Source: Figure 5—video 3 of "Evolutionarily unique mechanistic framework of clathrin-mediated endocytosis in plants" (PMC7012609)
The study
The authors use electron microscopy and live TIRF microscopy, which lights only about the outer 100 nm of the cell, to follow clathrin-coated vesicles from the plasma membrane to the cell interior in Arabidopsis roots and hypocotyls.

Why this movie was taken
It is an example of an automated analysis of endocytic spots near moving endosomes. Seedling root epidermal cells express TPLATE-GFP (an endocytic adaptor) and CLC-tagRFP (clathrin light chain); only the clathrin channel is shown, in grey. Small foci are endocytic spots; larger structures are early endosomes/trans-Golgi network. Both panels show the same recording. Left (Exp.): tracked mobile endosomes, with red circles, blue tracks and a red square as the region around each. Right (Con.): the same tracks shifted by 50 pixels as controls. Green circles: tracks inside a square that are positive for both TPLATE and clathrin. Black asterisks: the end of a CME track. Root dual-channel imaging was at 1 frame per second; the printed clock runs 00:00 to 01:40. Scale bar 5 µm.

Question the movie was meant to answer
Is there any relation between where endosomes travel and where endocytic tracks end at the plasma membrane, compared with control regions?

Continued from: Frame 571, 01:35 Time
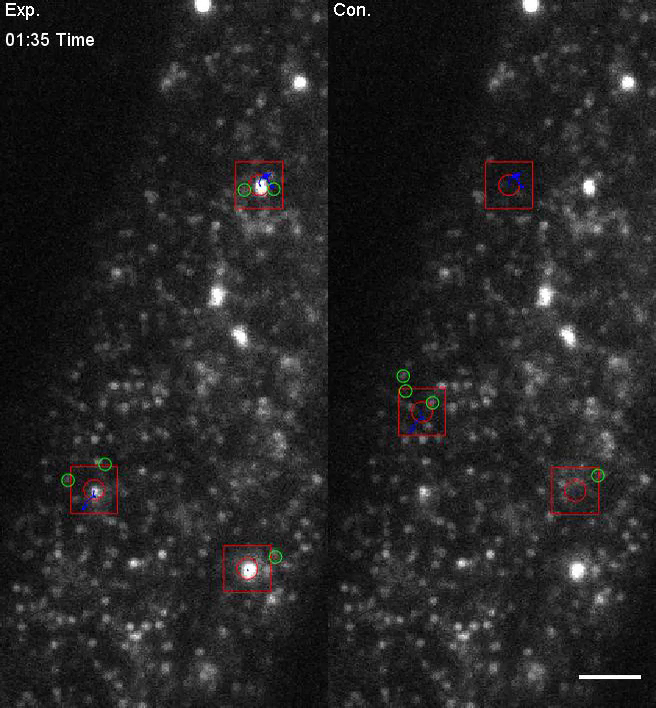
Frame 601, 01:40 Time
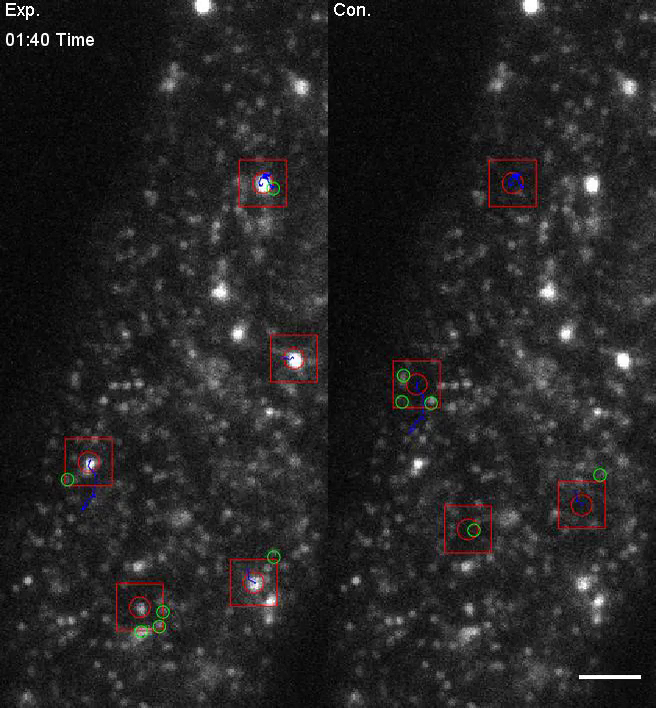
Three more endocytic tracks finish near endosomes/TGN bodies, none in direct contact. A site about 1.5 µm from a newly tracked body ends at 01:36, while that body is still dim; it brightens strongly by 01:38, probably approaching the membrane only afterwards. The lower-left endosome travels roughly 2.3 µm, and a TPLATE- and clathrin-positive site about 1 µm away ends at 01:37 as it passes. That timing suits vesicle pickup, but no transfer is resolved. The upper endosome's farther site, about 1.4 µm away, ends at 01:39 after some fifty seconds in view, while its nearer one persists.

A body tracked from 01:39 keeps three sites, and three sites in the lower-left control persist without a marked ending.

Over the whole movie, 22 endings are marked beside endosomes and 19 in the shifted controls, two of them the same sites. With similar numbers of sites watched in each, this difference is within chance, so the movie gives no clear sign that a passing endosome makes endocytosis finish. Occasional vesicle pickup remains possible but is not resolved.

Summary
At the cortex of root epidermal cells, TPLATE and clathrin build coated vesicles at many small, nearly immobile sites. Clathrin-bearing early endosomes/TGN, the presumed receivers of this cargo, move just beneath them. Tracks can end by vesicle departure, uncoating or abortion.

Endosomes alternated between pausing and running. One left the cortex by 00:07, one appeared within about a second near 00:47, and one ran about 7 µm in five seconds by 01:19. Bodies also closed up (00:11–00:20), docked (by 01:24) and separated (by 01:24).

Endocytosis continued with or without them. The first marked ending (00:04) fell in a control region, and endings then appeared in both sets: beside endosomes at 00:16, 00:19, 00:25 and 00:43–00:45, in controls at 00:23, 00:33, 00:37–00:38 and 00:45. Later, endosomes had a burst at 01:09–01:14, while controls had all three endings at 00:54–01:00 and four at 01:22. Many sites survived close encounters, including five at 01:17–01:19, and some stayed marked for 30–50 seconds beside an endosome. Endosome passage does not force a site to finish.

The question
No clear relation is visible. I count 22 marked endings in endosome regions and 19 in controls; two, at 01:14 and 01:18, are the same sites counted in both. The marked sites were watched for roughly 700 site-seconds beside endosomes and 830 in controls, giving about 3 and 2 endings per 100 site-seconds, a difference within chance. Endings lay about 0.1–2.3 µm from the endosome centre and 0.1–1.7 µm from the control centre, with no clustering at the endosome.

The comparison is not perfect. Some control regions overlapped other endosomes, as at 01:14 and 01:18 and probably 01:26, overlapping marks make site numbers approximate, and endings directly over an endosome are blurred by its own clathrin. One cell cannot exclude a weak effect. Within it, tracks seem to end largely regardless of where endosomes travel, so any vesicle pickup by a passing endosome would be opportunistic.

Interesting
1. Long-lived sites finish beside stationary endosomes and in empty controls alike: 01:20 and 01:39 near endosomes, 00:54 and 01:22 in controls. This suggests that vesicle completion is timed by the coat itself, with endosomes meeting released vesicles afterwards. Confidence is moderate. Aligning many endings to endosome arrival, adding a cargo marker, and comparing with randomised tracks in many cells would test it.

2. Endosomes reach and leave the cortex within about a second and switch between pauses and runs, while sites stay in place. Actin probably carries the endosomes, whereas plant endocytosis itself is reported to be actin independent (PMC8691179). I am confident in the motion, less so in the mechanism here. Actin labelling, latrunculin B and fast volumetric imaging would test whether runs stop while endings continue.

3. Bodies compacted by 00:20 and 01:35, and one separated into two by 01:24. This may be endosome fusion and fission, or just clustering. Confidence is low to moderate. Photoconvertible TGN membrane and luminal markers would show whether contents mix.

